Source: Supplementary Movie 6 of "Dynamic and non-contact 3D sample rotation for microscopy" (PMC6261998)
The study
The authors put magnetic beads into or next to a sample and apply a magnetic field, to set the sample's orientation in a microscope without touching it. They test this on live zebrafish embryos and larvae, and on fixed mouse embryos and artemia.

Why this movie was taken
To try out reorientation of one living embryo during a long light-sheet (SPIM) time-lapse. The zebrafish embryo is Tg(H2A-GFP): GFP-tagged histone marks cell nuclei, shown in grey on black. Superparamagnetic beads (2.8 µm) were injected into its yolk, and it was mounted in agarose in a plastic (FEP) tube. Between periods of filming, the authors changed the view with four electromagnets around the sample and by turning the tube, so changes of view can come from the operator as well as from the embryo. One embryo is shown; the file opens with a title card. Frame interval, total duration and whether frames are projections are not stated for this movie; no scale is given for it.

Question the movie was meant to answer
What can be seen of the nuclei and of the embryo's overall shape over time, from each orientation chosen?

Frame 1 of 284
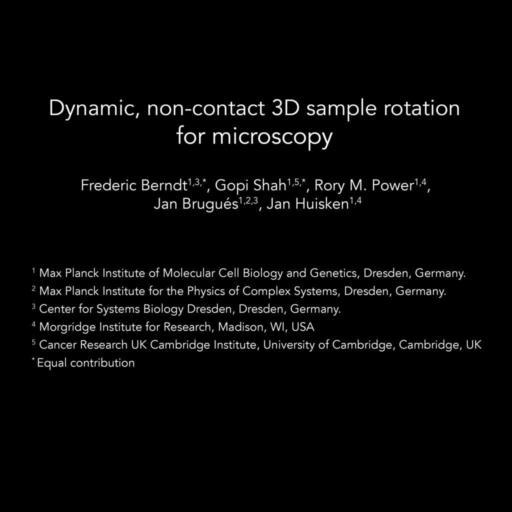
The system is a living zebrafish embryo whose cells carry GFP-tagged histone H2A. The histone is packed into chromatin, so each nucleus should appear as a separate spot, and a dividing cell should show its chromosomes condensing and separating. Cell membranes and cytoplasm are unlabelled, so the embryo's shape has to be read from where its nuclei lie.

In zebrafish generally, the cells form a cap on one large yolk cell, spread over it during epiboly, and converge toward the dorsal side to build a body axis that then lengthens from head to tail. The yolk cell feeds the embryo and carries its own nuclei in a layer beneath the cap. Here it also holds the injected magnetic beads, so a field can turn the whole embryo through its yolk without touching the cells.

The experiment asks which nuclei and what body form come into view from each chosen orientation, and whether development continues between reorientations. A sudden turn of the whole embryo may therefore be the operator's doing, whereas tissue movements should change the nuclei's positions relative to one another.

This frame is only the title card, so it says nothing yet about the embryo's stage, orientation or health.

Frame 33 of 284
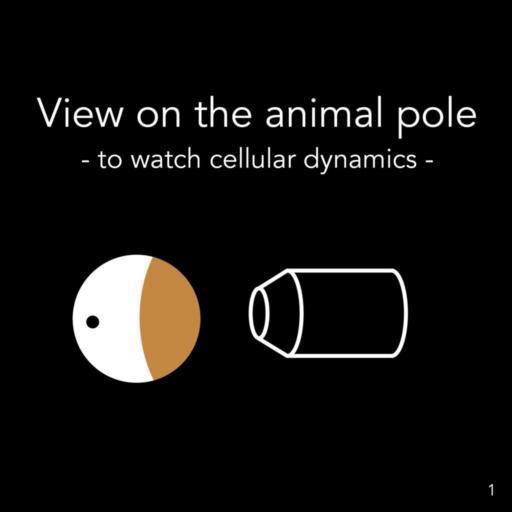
The embryo has still not appeared, but the cards announce its first orientation: the animal pole, where the blastoderm sits, will face the objective. The drawing shows a cap of cells on a round yolk, with a dot deep in the yolk on the far side that is probably the injected bead cluster. Such a cap suggests a blastula or early epiboly embryo, though a sketch cannot stage it.

Looking straight down on the cap should place many blastoderm nuclei face-on and near the lens, so H2A-GFP can report divisions and neighbour movements. In zebrafish generally, the early blastoderm divides in rapid, nearly synchronous waves that slow and lose synchrony around the midblastula transition. The same view is poor for following the cap's margin as it advances toward the vegetal pole, because the margin moves over the curve and away from the lens, which is a reason to reorient the embryo later.

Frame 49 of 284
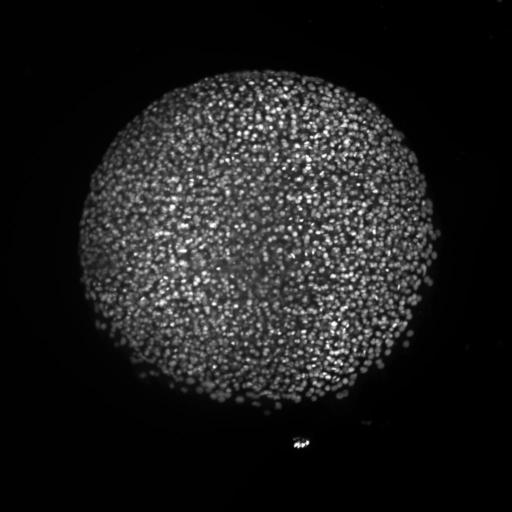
The embryo now comes into view as a blastoderm of a few thousand cells, their H2A-GFP nuclei packed over the dome facing the lens. Most nuclei are rounded and probably in interphase, while scattered small, very bright or bar-shaped ones are probably condensed mitotic chromatin. Their mixture suggests that neighbours no longer divide in step, as expected after the midblastula transition. Together with the many small nuclei, this points to a late blastula or early gastrula, though one still image cannot fix the stage or show movement.

Along one side the dense sheet gives way to scattered nuclei, either marginal blastoderm cells or yolk syncytial nuclei just beyond them; H2A-GFP alone cannot separate these. The compact bright cluster farther out lies beyond all the nuclei, at the very edge of where the yolk should end or just outside it. It may be a particle in the agarose and not the beads in the yolk, so it says nothing reliable about tilt. The dimmer centre could reflect a thinner blastoderm, but uneven light-sheet illumination is equally possible.

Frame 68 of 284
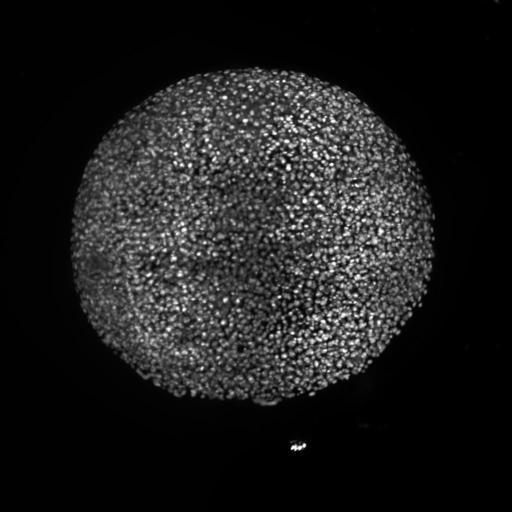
The blastoderm is spreading in early epiboly while its cells keep dividing. Nuclei stream away from the animal pole in all directions, slowly at first and then faster, so patches of tissue end up about a fifth farther apart, although the outline they trace hardly widens because the edge runs over the curve. Over the same interval the nuclei become about a tenth smaller and the sheet more crowded, so divisions, and probably deeper cells intercalating outward, must supply nuclei faster than spreading thins them. Scattered condensed nuclei persist, with no wave of mitosis across the cap.

The straggling nuclei along the margin disappear early, leaving a nearly continuous edge. The whole embryo turns by a few degrees in these first steps, but in a direction that should bring more of that margin into view, so roll does not easily explain the loss. Yolk syncytial nuclei being covered by the advancing blastoderm fits best, although marginal cells closing ranks would look similar.

The spaces between nuclei also darken. Radial intercalation could leave fewer blurred nuclei underneath; less unincorporated H2A-GFP in the cytoplasm is another possibility. A small flattened group protrudes late at the margin, but its identity is unclear, and it does not establish the dorsal side.

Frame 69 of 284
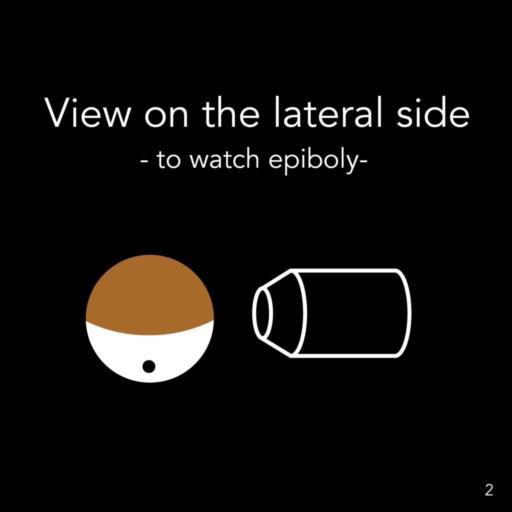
The embryo is out of sight while the operator turns it side-on, so no cell behaviour can be read here. The card says the lateral view is meant for watching epiboly, which fits the earlier reading that spreading was starting. The sketch has the blastoderm covering about half the yolk, but it cannot be used for staging. It again places the probable bead cluster in the vegetal yolk, away from the cells.

Side-on, the blastoderm margin should advance across the field rather than over the curve away from the lens, so its nuclei can report progress toward the vegetal pole. In zebrafish generally, deep cells intercalate and thin the blastoderm while the yolk syncytial layer, through its actomyosin and the yolk's microtubules, helps draw the enveloping layer vegetally. H2A-GFP can show the resulting nuclear movements, but not those forces. The coming jump in the embryo's outline will therefore be mainly reorientation, and only later movement of the margin can count as epiboly.

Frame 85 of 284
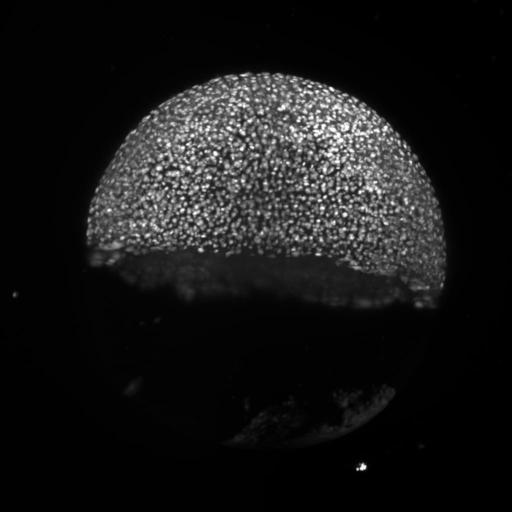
The blastoderm has spread over roughly half the yolk, so the embryo is near 50% epiboly, around the onset of gastrulation. This side view confirms that it has become a closely packed cap, but the change from the polar view is the operator's turn, so the margin's speed cannot be judged yet. Nuclei are dense right up to a sharp margin, with no obvious shield to identify the dorsal side.

Larger, blurred nuclei at both ends of the margin may belong to the yolk syncytial layer. The dim band below is probably the far margin blurred through the yolk, since together they trace a tilted ring; weakly labelled yolk syncytium could look similar.

The textured patch near the vegetal pole, inside the faint yolk outline, could be light scattered by the injected beads or yolk autofluorescence. The compact bright cluster lies outside that outline, so it is not the bead mass in the yolk.

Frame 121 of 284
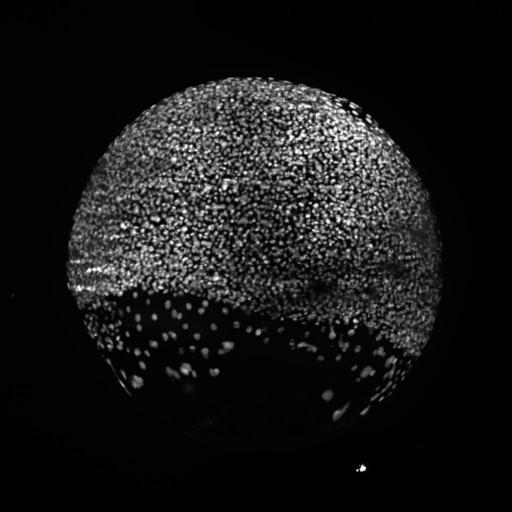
Epiboly continues into gastrulation, and its layers separate. Nuclei seen edge-on along both flanks keep moving vegetally, while sparse, larger nuclei emerge beyond the dense deep cells and run ahead, finally leading by up to about a quarter of the embryo's diameter on one side. The leading ones, some irregular or clustered, are probably yolk syncytial nuclei; flat enveloping-layer nuclei may share the gap.

The facing deep margin seems to plunge vegetally, then stall and draw back on one flank, but most of this is probably the whole embryo rolling one way and then the other. Nuclei far from the margin, toward the animal pole, shift with it both times, and the near and far margins first close on each other. On the other flank the dense margin keeps advancing, so the apparent stall is not an arrest of deep cells.

In zebrafish generally, the yolk syncytial and enveloping layers are coupled and lead, whereas deep cells lag. In control embryos with labelled yolk syncytial nuclei, those nuclei kept pace with the blastoderm margin; they ran ahead of it when epiboly was impaired by loss of aplnra (PMC2783034). A gap this wide may therefore mean delayed deep-cell epiboly, though internalisation at the margin could contribute. The rolls keep the uneven margin from identifying dorsal.

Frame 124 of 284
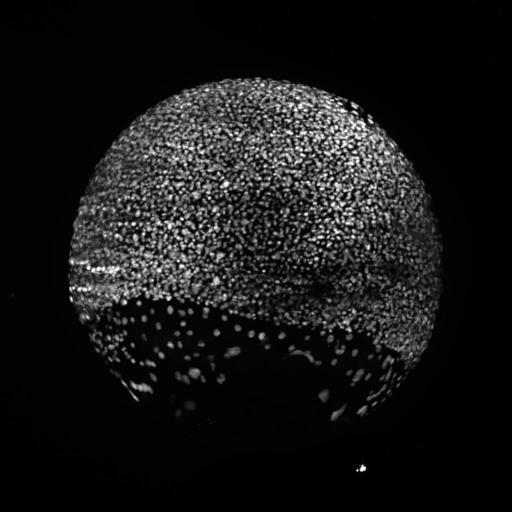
The leading nuclei keep their wide lead over the deep cells and edge on toward the vegetal pole, while the deep-cell sheet behind them holds its place or slips back slightly. That slip is shared by facing nuclei well up toward the animal pole, so it is probably the embryo still rolling slowly and not deep cells retreating. A faint, blurred pair ahead of the clusters moves steadily vegetally. Nuclei on opposite flanks also drift toward each other, as expected if they follow a sphere whose circumference narrows below the equator. They remain large and often clumped, which fits yolk syncytial nuclei, though H2A-GFP cannot prove it.

In the final step the deep margin and most sparse nuclei shift vegetally together, by about a nuclear diameter, keeping their arrangement, and one flank moves more than the other. Such an abrupt common shift probably includes a small turn of the whole embryo, or a longer gap in filming; I would not count it all as epiboly. The gap between the layers therefore stays open, and because a roll moves both layers together it cannot have made the gap. Whether deep-cell epiboly is delayed remains undecided.

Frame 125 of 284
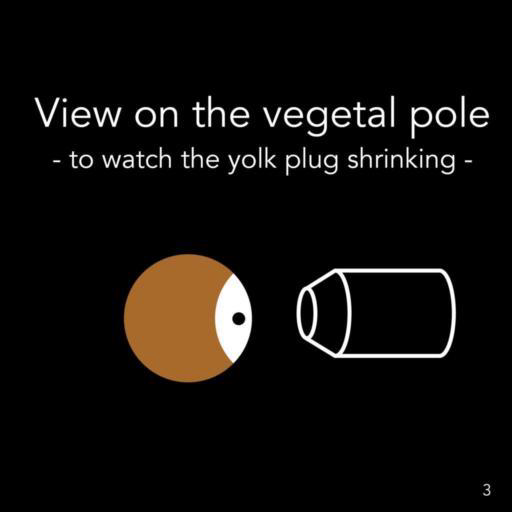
The embryo is out of sight while its vegetal pole is turned toward the lens, so no cell movement can be read here. The card names the next process as shrinkage of the yolk plug, the last part of the yolk cell not yet covered by blastoderm. The sketch draws more coverage than the deep cells had reached in the last view, but it cannot be used for staging.

In zebrafish generally, once the margin passes the equator, a contractile actomyosin band in the yolk syncytial layer helps draw the enveloping layer closed like a purse string, while yolk membrane ahead of it is internalised. H2A-GFP will show the plug only as a nucleus-free area.

Seen from this pole, the margin should form a ring. This could show whether the deep cells catch up with the leading nuclei, and whether the uneven margin seen from the side was a real difference around the embryo or just tilt.

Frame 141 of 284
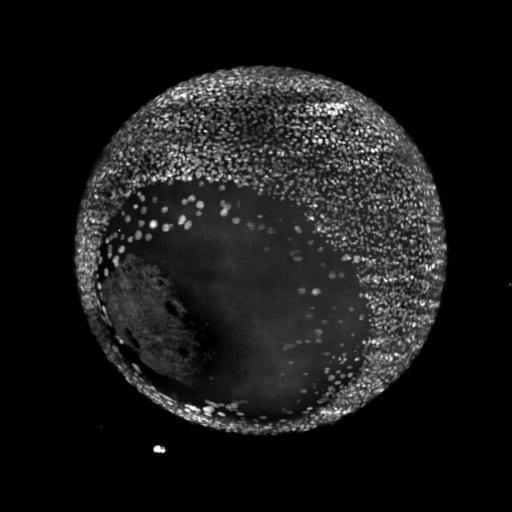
The blastoderm now rings an open yolk plug, with its margin past the equator and still converging toward the vegetal pole, perhaps around 70 to 80% epiboly. The vegetal pole is not centred: the blastoderm looks broad on one side and thins to a rim on the other, as tilt would produce. The uneven margin seen earlier therefore still cannot be assigned to dorsal or ventral, and no shield stands out. The change of view is the operator's, so the rate of closure cannot be read yet.

Large, well-spaced nuclei lie ahead of the dense deep cells along much of the ring, so the gap was not confined to the flank seen side-on. Their size and spacing still favour yolk syncytial nuclei, possibly with enveloping-layer nuclei among them. The central yolk has almost none, as expected for uncovered yolk.

The textured, pitted patch lies inside the yolk near the thin rim. It may be the injected beads and disturbed yolk, but without a bead marker this stays a guess.

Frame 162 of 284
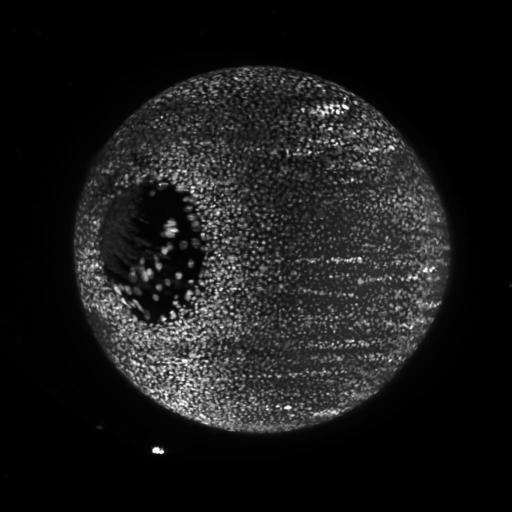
The blastoderm is closing over the yolk, taking epiboly to roughly 90% or more. The dense deep-cell sheet advances mostly from the broad side, shrinking the exposed yolk plug to a small oval. The flanks contribute clearly only later. Early on, the whole embryo also turns: one flank's margin draws back while the opposite rim broadens, and the textured yolk patch swings the same way by perhaps 30 degrees around the embryo's centre, partly in a few abrupt steps. Later the patch is almost still while the sheet keeps streaming toward the plug, so that narrowing is real closure.

The large nuclei gather into a clumped arc and move inward ahead of the deep cells, as expected if they are yolk syncytial nuclei drawn toward the pole. The deep margin then moves faster and narrows the gap, so any deep-cell delay was not an arrest. Contraction of the actomyosin band probably helps closure, but H2A-GFP cannot show it.

Nuclei become tightly packed around the plug, consistent with cells crowding into a shrinking circumference. No axis is yet distinct enough to identify the dorsal side.

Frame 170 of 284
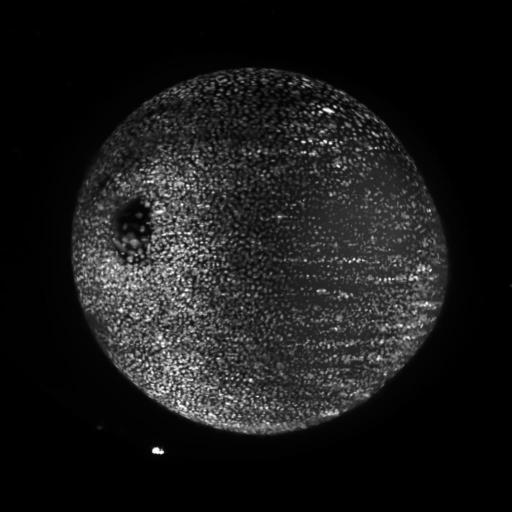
Epiboly is nearly complete, perhaps 95% or more: the blastoderm has reduced the exposed yolk plug to a small oval with less than a quarter of its earlier visible area. The margin closes fairly steadily from all around. The broad side still travels farthest, but the opposite rim now advances toward it, so a whole-embryo roll cannot explain the closure.

The deep cells also catch up with the large nuclei. Those nuclei crowd together inside the plug, and fewer remain visible as the dense sheet reaches them. Deep cells passing over them would fit yolk syncytial nuclei, though enveloping-layer nuclei may be among them. The textured yolk patch disappears as the rim closes, also probably covered. Constriction of the yolk's actomyosin band is a likely driver, unseen with H2A-GFP.

Away from the plug, one flank flattens and its nuclei look sparser. Cells may be leaving it by convergence toward the dorsal side, but uneven illumination could also make it look sparse, so dorsal remains unassigned.

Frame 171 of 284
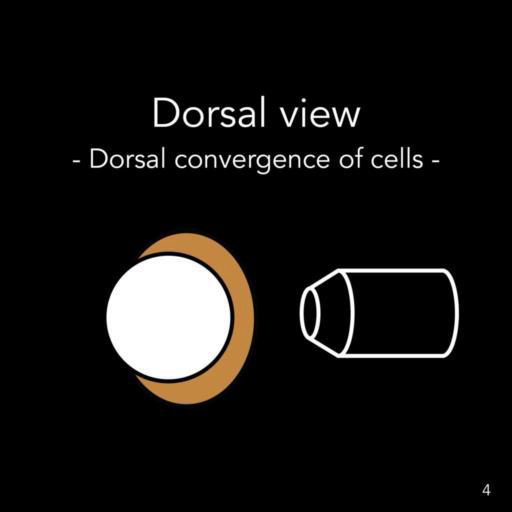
The embryo is out of sight while its dorsal side is turned toward the lens, so the final closure of the yolk plug goes unseen. The card names dorsal convergence as the next process, and its sketch draws the tissue as a crescent wrapped around the yolk, thickest toward the objective. That suggests a forming body axis, but it cannot stage this embryo.

In zebrafish generally, lateral cells migrate dorsally, then elongate and intercalate between neighbours under planar cell polarity (Wnt/PCP) signalling, narrowing the axis while lengthening it from head to tail. H2A-GFP can report this as nuclei moving toward the midline from both sides and crowding into a band, but not the cell shapes or signals behind it.

The operators evidently judged which side is dorsal, but the card does not link it to the sparse flank seen earlier. Opposed movement from both sides would separate convergence from a roll of the whole embryo.

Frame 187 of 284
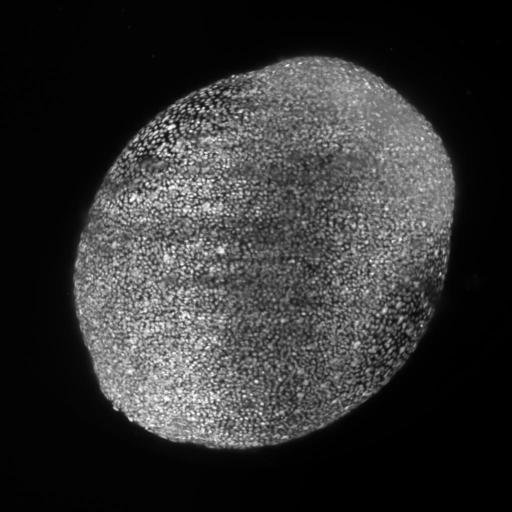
The embryo now appears to be at the end of gastrulation, around tailbud stage. Blastoderm nuclei cover the whole visible yolk, and the embryo is ovoid instead of round, as expected once convergence and extension begin to lengthen the axis. No yolk plug shows, which fits closure, but the vegetal pole may be turned away.

Closely packed nuclei fill a broad zone along the long axis, while nuclei near both opposing flanks are more widely spaced, with dark gaps between them. This is what cells leaving lateral regions for the dorsal side would produce, and it lends some support to that reading of the sparse flank seen earlier. Light-sheet shadows streak the surface, so I trust spacing more than brightness.

One end has especially small, crowded, blurred nuclei, probably thicker tissue, but H2A-GFP alone cannot say whether it is head or tailbud. No sharp midline is visible, and convergence itself must await opposed movement from the two sides.

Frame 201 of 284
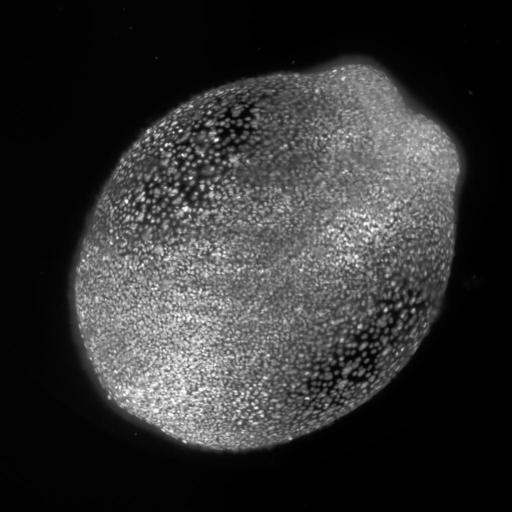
The embryo is now converging dorsally: cells are leaving both flanks and packing into the axial band between them. The sparse regions on opposite flanks widen and their inner borders both move toward the midline. A roll would shift both the same way, so this is the opposed movement earlier notes were waiting for.

Where the deep cells thin out, large, widely spaced nuclei remain, probably enveloping-layer or yolk syncytial nuclei uncovered by their departure. Directed migration and then mediolateral intercalation, guided by Wnt/PCP in zebrafish generally, are the likely mechanisms, but H2A-GFP shows only the nuclear redistribution. The outline barely lengthens, although extension around the yolk would be foreshortened here.

At the crowded end, a cleft appears early and deepens, leaving two lobes on either side of the axial line. This is probably thickened anterior neural plate rising beside a midline groove, which would make this the head end, but a tailbud remains possible.

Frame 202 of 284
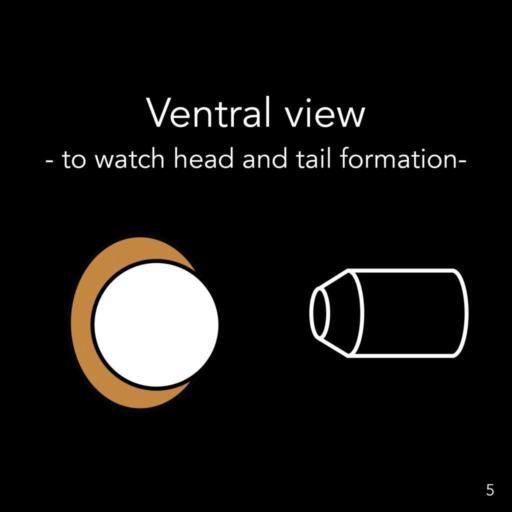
The embryo is out of sight while its ventral side is turned toward the lens, so no cell behaviour can be read here. The card names head and tail formation as the next process; its sketch places the thick dorsal axis behind the yolk, with both ends curving round toward the objective, but it cannot stage this embryo.

In zebrafish generally, convergence leaves few deep cells ventrally, so the yolk there is covered mainly by enveloping layer over yolk syncytium. H2A-GFP should then show sparse, large nuclei between two dense ends. The head thickens as the anterior neural plate and underlying prechordal mesendoderm build up, while the tailbud forms where the blastoderm margin closed and later grows out from the yolk.

Seeing both ends together could test whether the cleft, two-lobed end is the head, as I suggested. It should also reveal lengthening that was foreshortened dorsally.

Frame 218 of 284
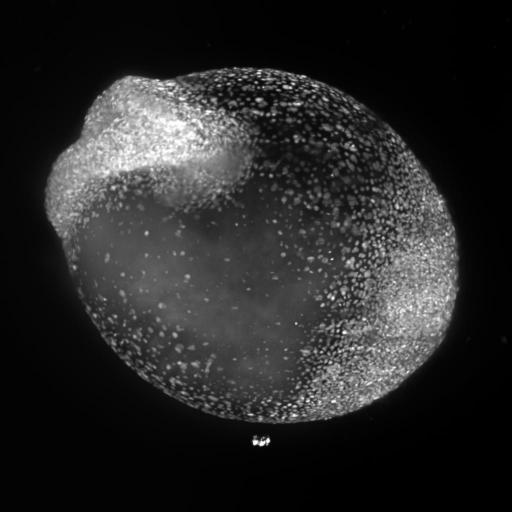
The embryo has built two separate poles of dense tissue, with the ventral yolk between them largely emptied of deep cells, as dorsal convergence should leave it. The operator made the turn, so this view shows the outcome but not the rate of lengthening.

One end is thick, packed with small nuclei and raised from the yolk as two lobes with a notch between them. This strengthens the reading of the cleft end as the head, probably anterior neural plate. A blurred mound beneath it, reaching over the ventral yolk, may be the polster, the prechordal tissue that forms hatching gland, but H2A-GFP cannot identify it. The opposite end is broader and flatter, its nuclei thinning gradually onto the yolk, as expected of a tailbud that has not yet grown out.

The scattered nuclei between them are probably enveloping layer and yolk syncytium; some of the smallest could be cell debris. The stage is around tailbud or slightly later, with no somites visible from this side.

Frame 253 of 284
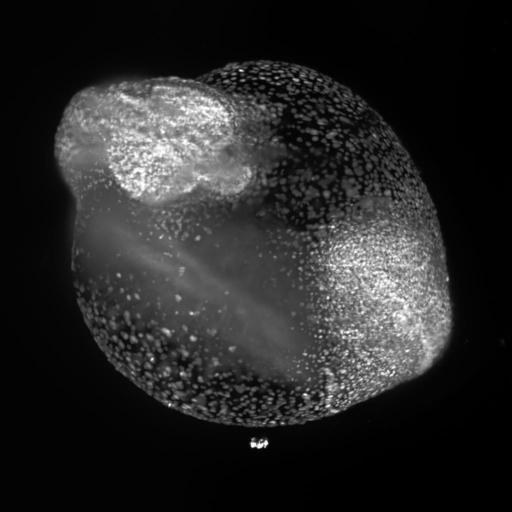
The embryo is shaping its head and tail, probably during early somite stages, though no somites are visible. Its two ends move toward each other over the ventral yolk: nuclei of the head and of the tail end travel in opposite directions, together by about a fifth of the embryo's length. A roll would carry both the same way, so this fits the axis still extending around the yolk.

At the head, anterior tissue folds into a compact, sharply bordered mass. The notch between its lobes smooths out first, then the mass bulges over the yolk and streaks appear among its nuclei, as expected if neural plate is becoming brain rudiment. The earlier blurred mound resolves into two parts: a rounded lobe attached to the head, possibly an optic vesicle, and a looser patch of nuclei on the yolk, a better polster candidate.

At the opposite end, dense tissue advances over the yolk where it faces the head but withdraws along one flank, so its cells gather inward into a more compact patch. Later a blunt corner protrudes, probably the tailbud beginning to stand out.

A faint diagonal band sharpens between the two ends, probably the far-side dorsal axis blurred through yolk and narrowing by convergence. Sparse nuclei shift on both flanks, so a slight roll may contribute, but it cannot explain the folding.

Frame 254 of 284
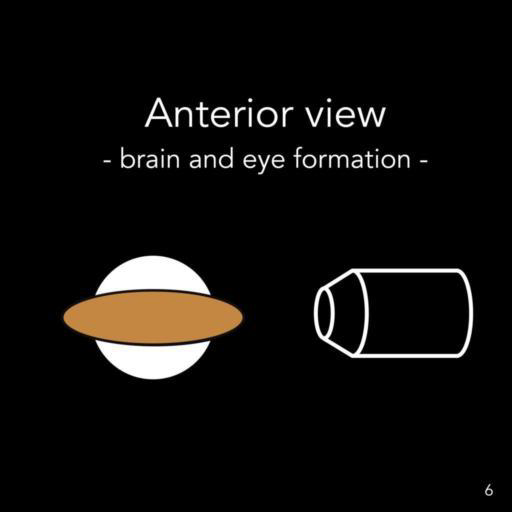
The embryo is out of sight while its head is turned toward the lens, so nothing can be read about its cells here. The card names brain and eye formation as the next process. Its sketch now draws the body as a long ellipse reaching past the yolk at both ends, but it cannot show how far this embryo has lengthened.

In zebrafish generally, the neural plate converges into a solid keel and then a rod, which opens a lumen later. Meanwhile, eye-field cells move outward from the forebrain on both sides and form optic vesicles. H2A-GFP should show these as dense nuclear lobes flanking a midline, though it carries no eye or brain identity.

Seen head-on, the left and right sides can be compared. If the rounded lobe seen ventrally is an optic vesicle, it should have a matching partner across the midline; a single midline lobe would argue against that.

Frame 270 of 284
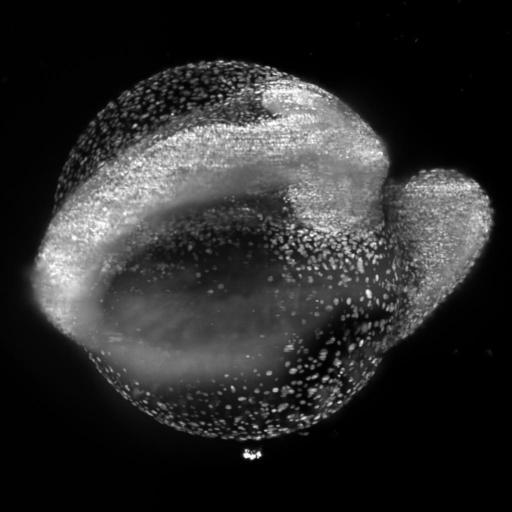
The embryo now has an elongated body wrapped around its yolk, with a widened head, consistent with an early-to-mid somite stage, though no somite boundaries stand out. The operator's turn separates this view from the last, so it shows an outcome and no rate. Convergence and extension have probably packed small nuclei into the dense axial band. The band curves around one side of the yolk, and a blurred continuation seems to pass behind it toward the rounded lobe that projects beyond the yolk. That lobe is probably the tailbud, separated from the head by a cleft, though its connection to the trunk is not in focus.

At the head end, dense tissue extends on both sides of the axial band. This gives the earlier lobe a likely partner and supports paired optic vesicles, but oblique foreshortening prevents a fair comparison of their size. Looser, larger nuclei spread over the yolk beside the nearer lobe; these may include polster cells as well as enveloping layer and yolk syncytium.

